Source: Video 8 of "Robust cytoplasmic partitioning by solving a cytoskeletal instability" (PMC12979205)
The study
The authors combine theory, simulations, undiluted Xenopus laevis egg extract, and live zebrafish and Drosophila embryos to ask how microtubule asters set and keep boundaries between cytoplasmic compartments without membranes between them.

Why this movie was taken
To look closely at the region where neighbouring asters meet. Extract is supplemented with sperm nuclei, from which asters form; the matching experiments use extract arrested in interphase with cycloheximide, which blocks cyclin B1 translation (arrest is not restated for every slide). Green is tubulin (the methods describe pig tubulin labelled with Alexa 647), imaged by spinning disk confocal. Four slides follow one another: high-resolution confocal imaging, 3D confocal imaging, a 3D agent-based simulation of two asters confined in a slab (not real data), and another confocal recording with a white arrow added by the authors. Scale bars in the first and last slides are 100 µm. The printed clock is in minutes, reading 0.33 min in the first frame and 57 min in the last; these belong to different recordings, so time is not continuous across slides.

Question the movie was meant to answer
What happens over time to two neighbouring asters and to the interface between them, and does a simulation behave similarly?

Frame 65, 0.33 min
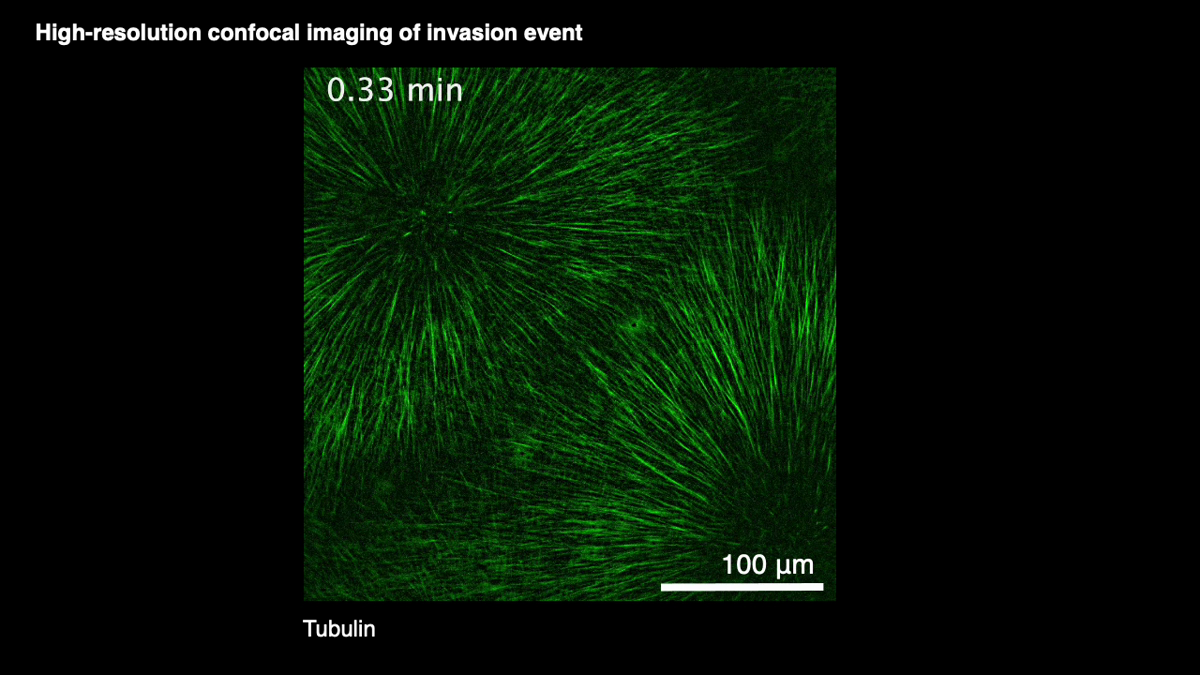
Two microtubule asters have grown until they face each other in undiluted frog egg cytoplasm, with no membrane between them. Sperm nuclei bring in centrioles, which assemble centrosomes from egg components. Microtubules then radiate with their growing plus ends outward, while dynein moving toward minus ends draws organelles inward, so each aster organizes a cell-sized compartment. In other Xenopus extract work, asters are branched networks of microtubules only about 15 µm long (PMC7759381), far shorter than the aster radius, so asters must expand by nucleating new microtubules from existing ones (PMC5207775). That self-amplification is opposed where asters meet: antiparallel overlaps recruit the chromosomal passenger complex, which blocks interpenetration and disassembles microtubules locally (PMC7759381).

Here tubulin shows two radial arrays with centres nearly 300 µm apart, one centred well inside the field, though its outer sides are cut off, and the other centred near the field's edge. Their microtubules converge on a tubulin-poor seam, clearest below the first aster, where its radial bundles thin out and meet fibres running crosswise. Between the two centres the gap is narrower and less clean, with fibres of both orientations close together, so some overlap is possible. Neither aster has visibly taken over the other's territory. The slide is labelled an invasion event, so the test is whether this boundary holds or self-amplifying growth carries one aster into its neighbour.

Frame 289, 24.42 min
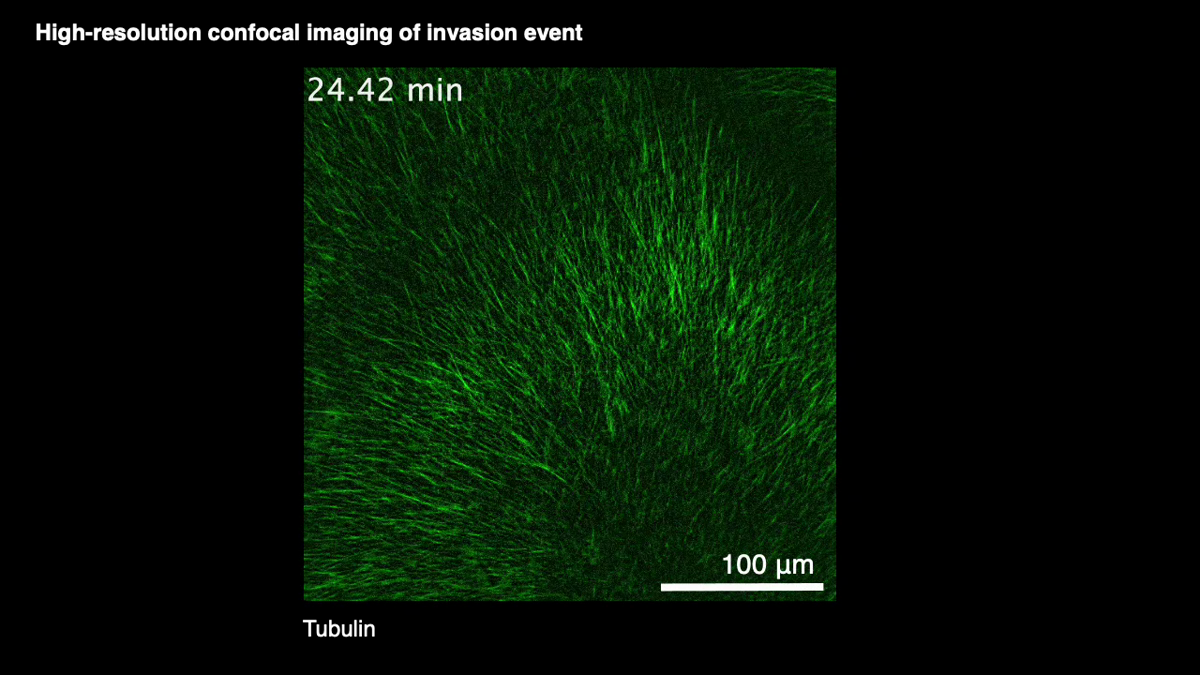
The boundary has failed: the aster near the field's edge has invaded its neighbour and replaced its radial array. By about 8 min the losing aster's core is disordered, with short, poorly aligned microtubules. By about 12 min most fibres around that core already line up with the winner, while the seam below it still stands; that seam disappears between roughly 12 and 17 min as the neighbour's fibres sweep through. By 24 min nearly all the microtubules, even at the loser's former centre, point back toward the winner.

This gradual replacement fits self-amplifying nucleation. Branching from existing microtubules copies their polarity, so once the invader's microtubules cross the seam they can seed more of their own kind, while the loser's turn over without enough replacement. Polarity and nucleation are not imaged here, so this remains inference. The winner's focus also shifts roughly 80 µm, obliquely toward the invaded territory and mostly after the loser's core has lost order, perhaps through dynein pulling along its lengthened side, and its core becomes sparse. Wholesale drift alone is less likely, because the losing array disorganizes in place.

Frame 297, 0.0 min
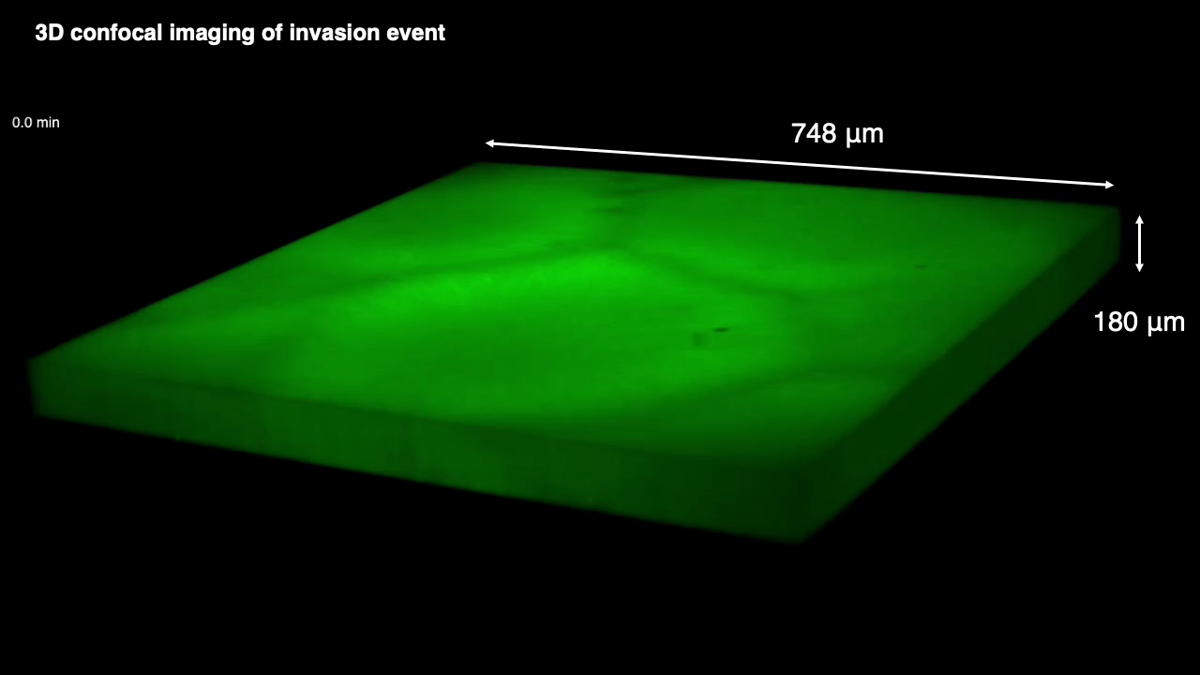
This is a fresh recording, so nothing carries over from the invasion just described. Here several asters have already divided a 180 µm-thick slab of cytoplasm into at least five territories: the largest, about 440 µm wide, two broad ones behind it, and two small ones at neighbouring corners. Tubulin-poor seams separate most of them and meet at a three-way junction behind the largest, as expected when neighbouring asters expand until they block one another. One small wedge is parted from the largest by only a shallow dip in tubulin, the weakest of the boundaries. The main compartments are wider than the slab is deep, so their competition is probably mostly sideways, across sheet-like interfaces. The seams are clear only on the upper face, so how far down they run is not yet shown.

In the largest compartment, and in one of those behind it, tubulin is brighter along the seam than in the interior. Self-amplifying nucleation could build such a dense periphery, with local growth suppression keeping the seam itself sparse. Alternatively, organelles gathered at the core may exclude tubulin or scatter light. The dense rims are where an invasion could begin.

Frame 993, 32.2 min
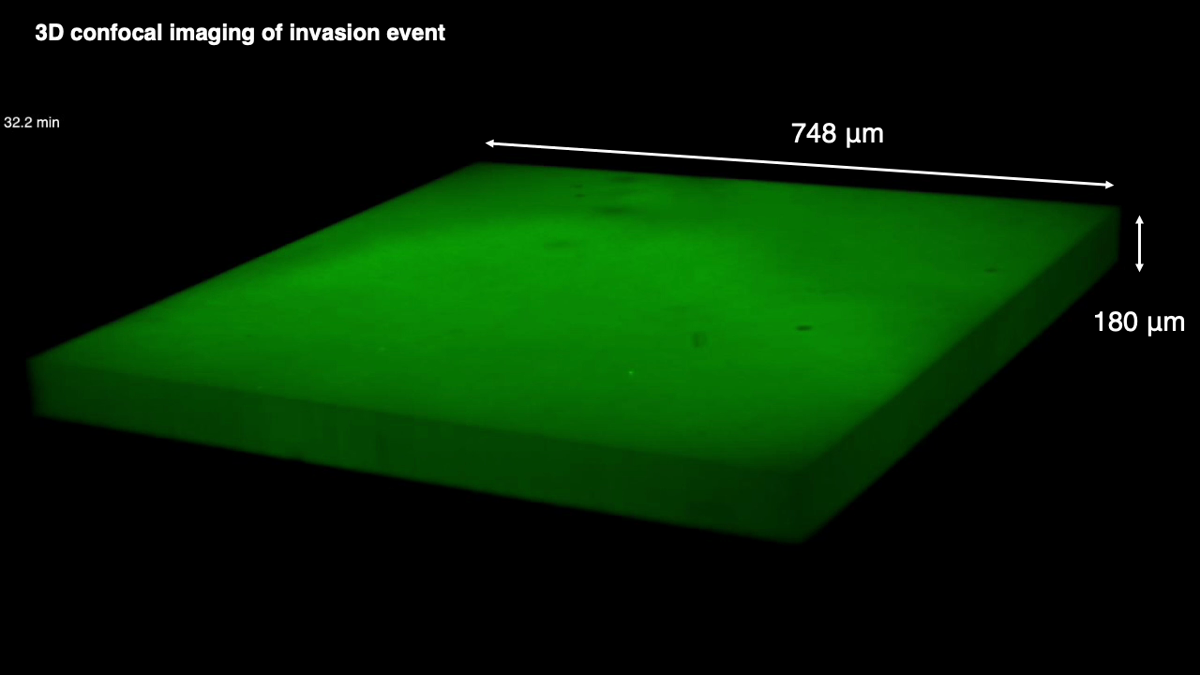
The largest aster has absorbed both small compartments and pushed deep into the two broad ones behind it. The wedge goes first, its weak boundary gone by about 8 min. The seam with the small compartment near the closest corner moves outward steadily from the start, by roughly 90 µm, and is gone by 15 min. The boundary facing the compartments behind resists longer: it advances 70–120 µm as a smooth arc, loses its sharp tubulin-poor line after about 21 min and by 32 min is mostly a step in brightness. The seam between those two compartments outlasts the small ones; it is still clear at about 21 min and fades only near 30 min. The takeover is therefore far advanced but not complete.

The winner's tubulin-dense rim travels with its expanding edge, supporting the earlier idea that the periphery is where growth amplifies. The rim then fades as its opposing boundaries weaken, perhaps as microtubule density evens out, though bleaching may contribute to the overall dimming. One dark particle inside the winner and one beyond it drift sideways by about 60–70 µm while a rod-shaped one nearby stays put, so local cytoplasmic flow probably also acts on the boundaries. Microtubule polarity is unresolved here, and the slab's sides don't show whether takeover is simultaneous at every depth.

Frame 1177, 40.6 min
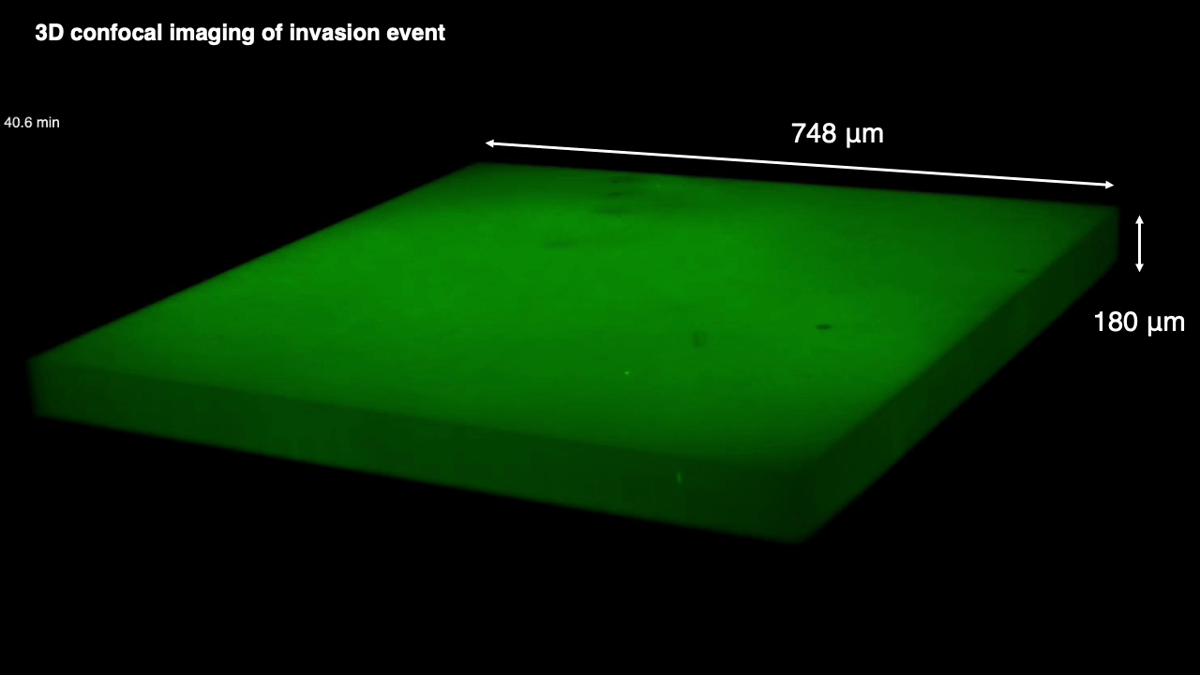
The takeover is still finishing: over these 8 minutes the winner's far edge, now a step in tubulin brightness rather than a dark seam, advances another 15–35 µm into the compartments behind. The step softens along most of its length but remains faintly visible, so the field has not become one even territory by the end of the recording. No seam re-forms and no new aster boundary appears. Microtubule turnover and continued nucleation beyond the old edge probably even out the density, although tubulin brightness alone cannot distinguish polymer from free subunits.

Particle motion is slow and local. A dark particle inside the winner creeps outward by about 15–20 µm and one beyond its edge by roughly 30–40 µm, while a rod-shaped particle in the winner's territory does not move. That rules out simple drift of the whole sample and suggests local cytoplasmic flow or transport toward a focus outside the field. The lack of recovery fits a self-reinforcing takeover, since a losing aster without its microtubules has little left to amplify, but whether its centrosome survives is not visible.

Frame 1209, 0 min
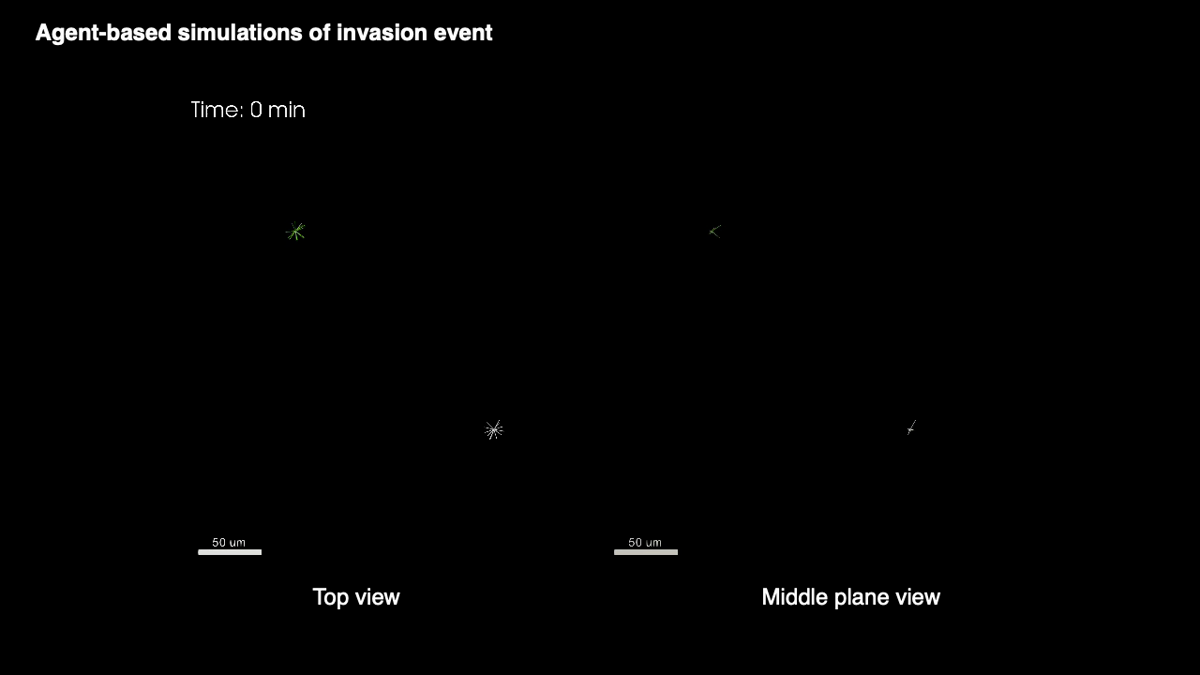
This is now a computer model, not extract, so it tests whether a few microtubule rules are enough to produce invasion. Two simulated asters start as tiny seeds about 220 µm apart, each a radial tuft of microtubules reaching only 5–10 µm from its centre. The middle plane catches just a few of each tuft's microtubules, as expected if they radiate in three dimensions within the slab.

The seeds begin at similar size and far from contact, so there is no interface yet and neither aster has an obvious head start. To meet, each must cover about 110 µm, more than ten times its present reach. If the model's microtubules stay short, as they do in extract, that would require self-amplifying nucleation. Microtubules are marked by aster, so any takeover can be traced to its source, which the single tubulin label in extract could not do. The model's exact rules are not shown here.

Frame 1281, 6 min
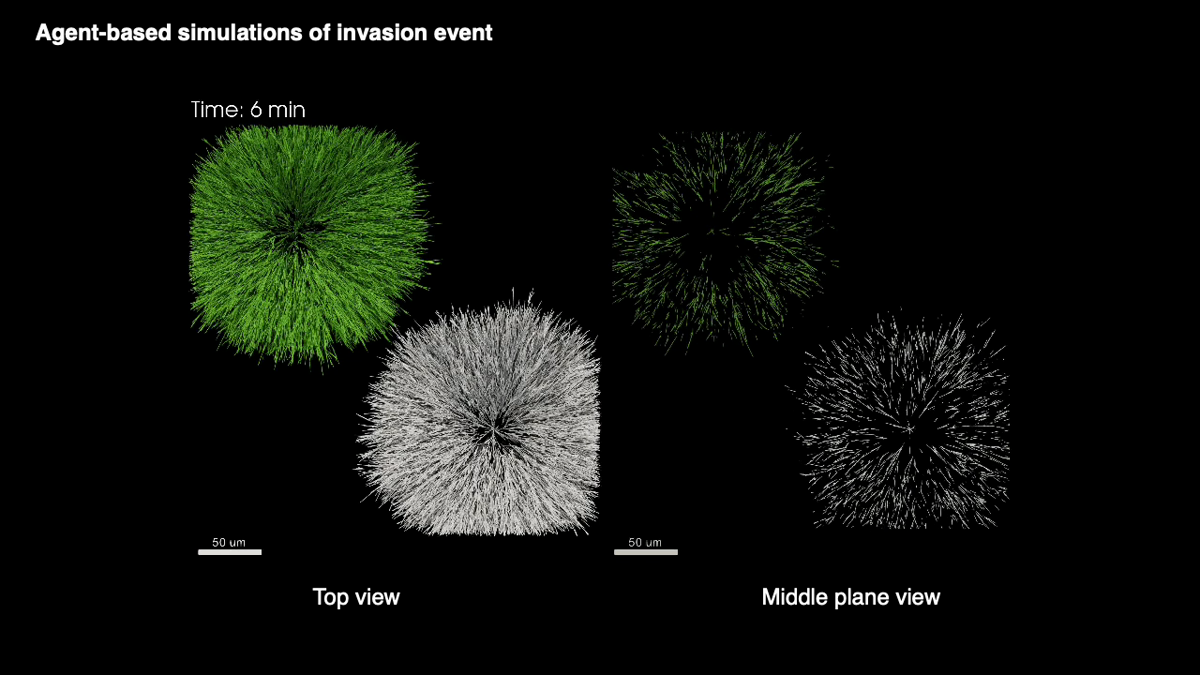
Both simulated asters grow from tufts into dense radial arrays and, by 6 min, have just reached each other. Their fronts advance at a nearly constant 15–20 µm/min, to radii of about 100 µm. The middle plane resolves many separate, roughly radial microtubules mostly about 5–15 µm long, most starting far from either centre. This supports the earlier conditional: the model's asters expand by nucleating new short microtubules outward, not by elongating those attached to the centrosome. Lobed edges at 1 min become rounder within a couple of minutes, probably as branching fills gaps left by the few founding microtubules. The cores end up comparatively sparse.

The two asters remain closely matched in size, so neither has gained a lead. The top view shows their edges touching, but the middle plane still shows a narrow gap, so contact is only beginning and no microtubules have visibly invaded. Their outer sides are flattened where they reach the simulation's limits, leaving the facing fronts as the contest to watch.

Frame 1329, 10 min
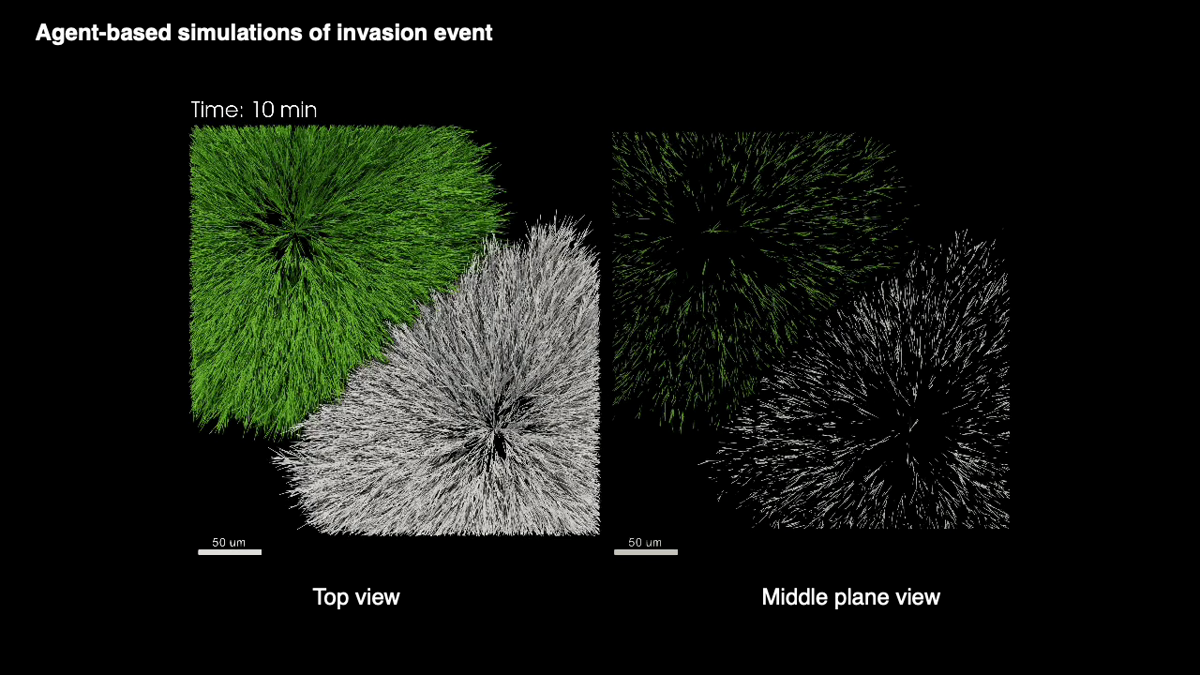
The simulated asters now block one another, turning a point contact at 6 min into a nearly straight interface about 230 µm long by 10 min. The interface sits roughly midway between the centres, as expected for matched asters growing at equal speeds. Free fronts still advance by about 50–60 µm on both sides, close to 15 µm/min, while the facing fronts stall. The arrest is therefore local, not a general loss of growth. The model probably includes some mutual suppression at contact, analogous to the antiparallel inhibition in extract, though its rules remain unseen.

In the middle plane the two microtubule populations stay largely separate, so there is no invasion yet. The interface does roughen: small tufts of one aster jut between its neighbour's microtubules, probably because nucleation is stochastic. Such an excess could be amplified by branching, making the tufts candidate starting points for takeover. Both cores also become sparser while the peripheries stay populated, resembling the dense rim in extract.

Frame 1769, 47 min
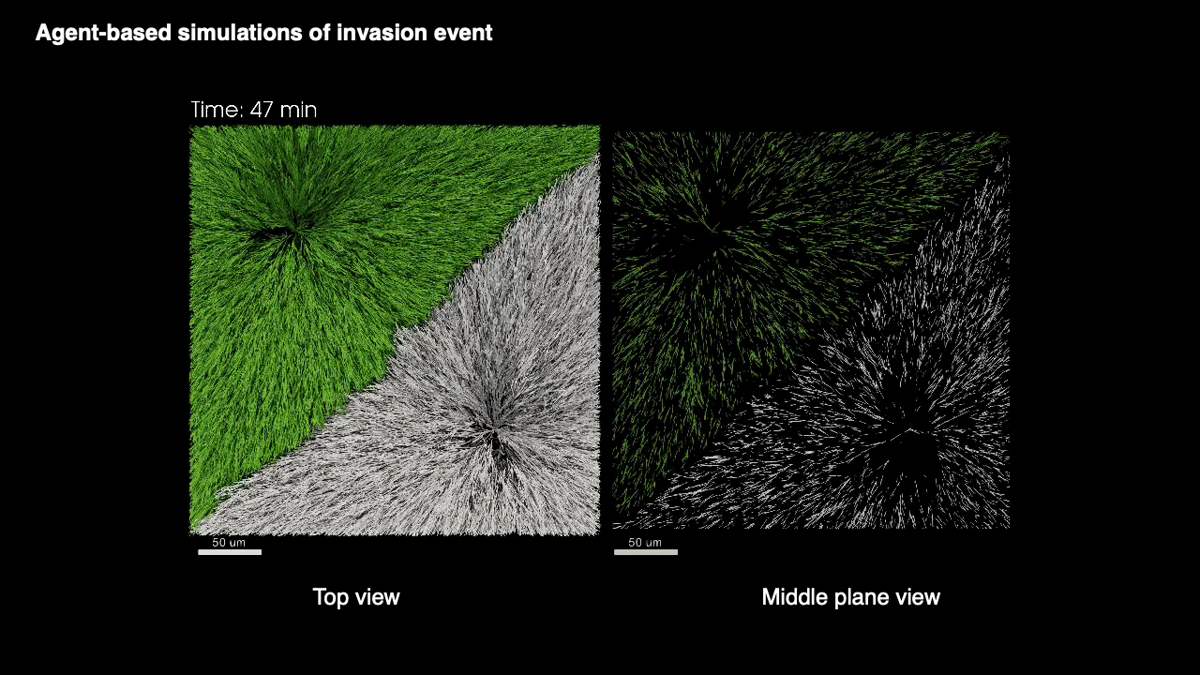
The simulated asters settle into a near-standoff. By about 16 min they have filled the remaining free space, and their interface crosses the whole domain. It then stays close to midway between the two centres through 47 min, with no microtubules visibly established beyond it in the middle plane. Short microtubules presumably keep turning over, so the boundary is probably a dynamic balance of nucleation against contact suppression. The balance is not perfect: one aster's share of the domain creeps from about 50% to 54%.

The small tufts I called candidate starting points come and go without being amplified into a rapid invasion, so local roughness alone is not enough here.

The interface's ends are less fixed. The gaining aster takes tens of micrometres along one end between 16 and 47 min. At the other end it first loses ground, then recovers it after about 28 min. This is only about 1–2 µm/min, against roughly 15 µm/min for free fronts, so it could be stochastic wandering or the start of a slow takeover. Core sparseness also fluctuates, so the thinning at 10 min was not a steady trend.

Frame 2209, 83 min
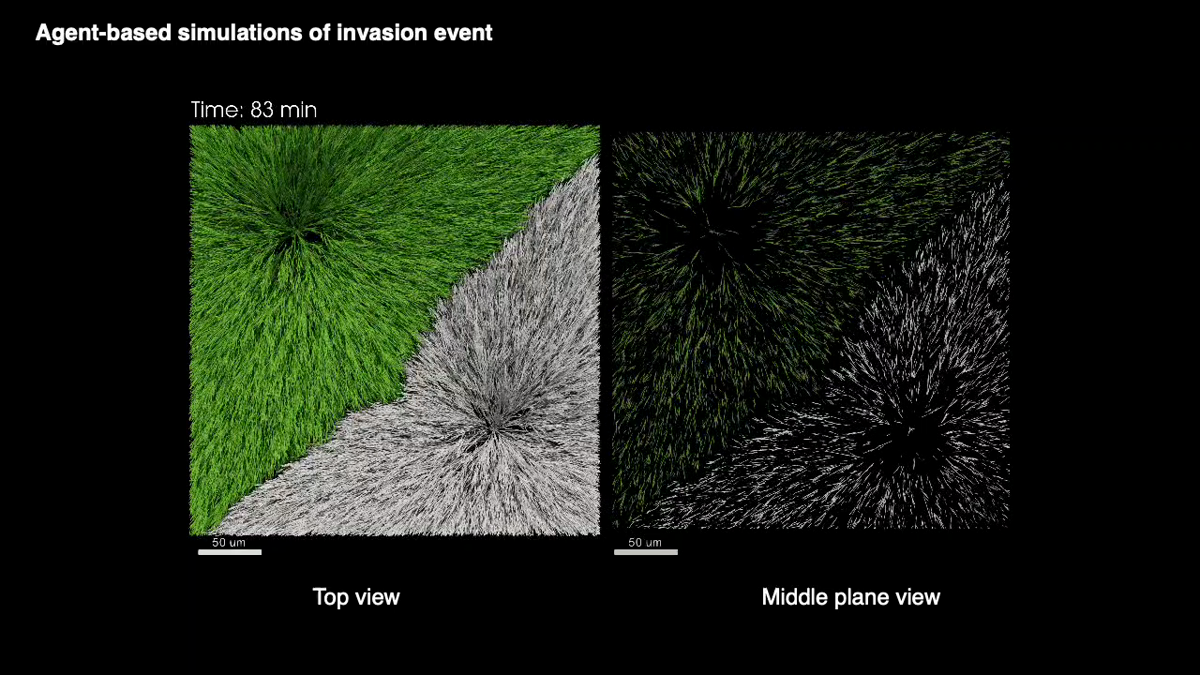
The simulated standoff is becoming a slow takeover. The aster that had gained at one end by 47 min now also advances at the opposite end and in the middle, moving its front roughly 20 µm past the midpoint between the centres and raising its share of the domain from about 54% to 57%. Most of the central gain comes after about 60 min. The average, near 0.5–1 µm/min, is still far below free growth.

The losing aster keeps a radial array and an active centre, and the middle plane shows no established islands of invading microtubules deep inside it. Territory is changing hands by local replacement along the front, unlike the disordered core in the extract. Stochastic gains may now be persisting because a larger population of aligned microtubules nucleates more of its own kind, tipping the balance against contact suppression. The losing side still holds a blunt central salient. Random drift cannot yet be excluded, but the winner's share has grown in almost every few minutes since about 20 min, whereas in the authors' stable version of the model the shares wander by a few per cent without a trend.

